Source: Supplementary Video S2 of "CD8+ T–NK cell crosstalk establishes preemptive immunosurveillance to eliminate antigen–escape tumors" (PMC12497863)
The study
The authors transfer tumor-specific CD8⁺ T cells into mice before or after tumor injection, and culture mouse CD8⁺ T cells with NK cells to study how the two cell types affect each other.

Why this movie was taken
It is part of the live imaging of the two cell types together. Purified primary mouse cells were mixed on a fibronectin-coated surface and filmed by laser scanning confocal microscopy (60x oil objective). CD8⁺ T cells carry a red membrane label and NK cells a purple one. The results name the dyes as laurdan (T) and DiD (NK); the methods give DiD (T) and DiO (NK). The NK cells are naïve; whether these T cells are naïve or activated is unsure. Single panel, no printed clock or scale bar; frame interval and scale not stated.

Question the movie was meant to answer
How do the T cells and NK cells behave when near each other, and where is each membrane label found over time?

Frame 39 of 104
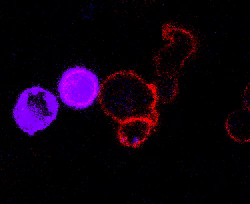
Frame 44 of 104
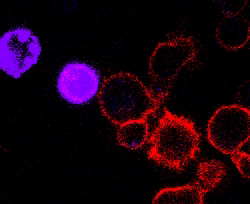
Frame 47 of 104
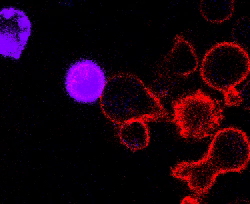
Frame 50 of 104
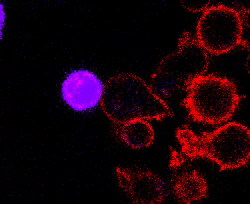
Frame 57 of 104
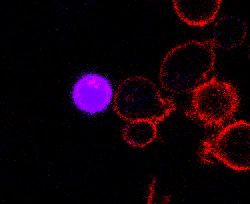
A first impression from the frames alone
The patch circles slowly during narrow contact, several-fold faster after release, and stalls under broad contact. Seen: the patch keeps the same rotational sense but does not move at a constant rate. It covers roughly a quarter-turn or less from frame 39 to 57, while narrow contact is held, then most of a turn from about frame 59 to 77, when contact is loose or absent. It lingers at the interface once the broad contact forms. The notes call the motion steady, so this rate change is unexplained. Inference: adhesion may act as a brake, making rotation a label-free readout of contact strength. Flow past an anchored neighbour or T-cell surface movement could supply the torque.

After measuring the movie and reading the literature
One round NK cell spins at changing speed
One round natural killer cell beside a T cell turned as a whole through more than a full circle at changing speed, but it sped up while its contact was unchanged and turned fastest as contact grew, so this movie does not show that contact acts as a brake.

A naive NK cell that had rounded up beside a large CD8 T cell carries a bright inner red patch next to a dark nucleus-like area. The first reader saw this patch circle slowly during narrow contact, faster after release, and stall under broad contact, and proposed adhesion as a brake. All of this rests on one NK cell; the second whole NK cell in the movie shows no sustained spin.

The turning is real and its rate changes. The patch goes clockwise at 4.4 degrees per frame in frames 39-57, 13.1 in 59-71 and 20.1 in 71-77. The kymograph shows one unbroken band, and from frame 57 the cell's own membrane ring turns too. Before 57 the ring cannot tell whole-cell turning from internal motion.

The contact story fails. The gap to the T cell is about the same before and after frame 59, so there is no release. The contact arc is 28 degrees in the slow period and 26 in the faster one, then grows to 44 when the cell spins fastest. Over 39-88, speed and contact are unrelated under nine definitions. Within 71-88 alone they are negatively related, which favours the brake, but after a pause at 77-80 the cell turns another 72 degrees under equally broad contact. From about frame 86 T membrane overlaps the patch.

The cause is untested. I expected the moving T-cell surface to drag the NK cell, but T-rim texture did not slide in 39-69, which speaks against that for the speeding-up phase. In the fastest phase a T-cell projection does move over the NK top at about 15 degrees per frame, then stops and moves back as the NK cell stops. The NK cell also circles its neighbour opposite to the sense passive rolling predicts. Against these, spin follows the NK cell's displacement in 39-77, and a bystander drifts later, so medium flow stays about equally likely. Thermal turning could explain the short reversals but not 292 degrees in 18 frames.

The other movie has no comparable NK cell; one round T cell there turns. The source paper's Figure 5 and supplements report membrane transfer and T-cell slowing, and I found no mention of spin; the Figure S4 image could not be opened. Reading adhesion from rotation is already published for rolling cells under flow (PMC5349612). What remains is one unevenly turning cell with no demonstrated link to adhesion. The decisive test is spin against T-cell surface speed in many pairs, with flow beads.

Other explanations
1. Passive motion (medium flow, drift, thermal turning), about 35%. For: spin goes with NK displacement in 39-77 (rho 0.54 with downward, -0.59 with sideways velocity; for the downward component 6% of circular shifts did as well); a bystander T cell drifts left over 83-104 as the NK cell also shifts (low-quality fits); ideal thermal turning is 11-18 deg rms per frame, 51-80 deg per 20 frames (assumed size and interval). Against: 292 deg in 18 frames is several-fold more than thermal; over frames 3-102 spin and NK velocity are unrelated (rho 0.00 and 0.11); the small T cell holds 160-190 deg in nearly all sampled frames 1-48 and near 225-257 in 60-95. Flow is not excluded.
2. Contact as a brake, about 8%. For: the 71-88 relation and the stalls at 77-80 and 86-98. Against: no release at 59, fastest spin as contact grows, turning resumes at 80-86, fast turning at 12-18 under wide contact, no overall relation. n = 1 cell.
3. Active internal or cortical motion of the NK cell itself, about 12%. For: ring shifts lag interior shifts at 72-77 and ring is uninformative before 57. Against: the ring does turn after 57.
4. Out-of-plane tumbling or new structures in the section, about 10%. Likely contributes in 19-33 (weak patch) and after 86; unlikely alone in 35-80 (continuous band).

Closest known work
PMC5349612 (opened), nearest: tracks rotation of single rolling cells and uses inverse angular velocity as a label-free proxy for adhesion. Same: spin as an adhesion readout, so that idea is in print. Differs: flow over a P-selectin surface, not cell-cell contact. Left as new: only the description of one NK cell turning beside a T cell, cause unknown.
PMC4448150 (opened): rearward actin flow of 0.31 um/s in mouse cytotoxic T cells, continuing in target conjugates. Same: a possible drive of the right speed. Differs: no spinning partner in the passages read.
PMC12849310 (abstract only): detached Dictyostelium show cortical flow but surface particles do not move, which speaks against assuming flow drags a neighbour.
Nine searches gave no NK cell spun by a T cell; they match titles and abstracts only.

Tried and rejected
T-rim sliding as driver in 39-69: no shift found; the same measure does find NK-ring turning in 57-69.
General bleed-through as source of the patch: the second, equally saturated NK cell has mean excess red 3-7 v 25-32 here, and Video1's main NK cell 2.4-2.9. Purple is saturated, so bleed from one brighter cell remains possible and 'T label' is unproven.
Tracking bias: with a still patch (frames 1-9) the tracker gives 1.5 deg/frame.
Splicing or repeats: frame differences continuous, 5.3-11.8.
The large-T circle fit fails at 72 and 78, so no gap is claimed there; small-T spot at 54 and 60 is near background. Second NK nucleus stayed within 8-48 deg in frames 30-43, then drifted to about 336 by 47 as it left the frame. A check returned nothing; its analyses were rerun in checks.

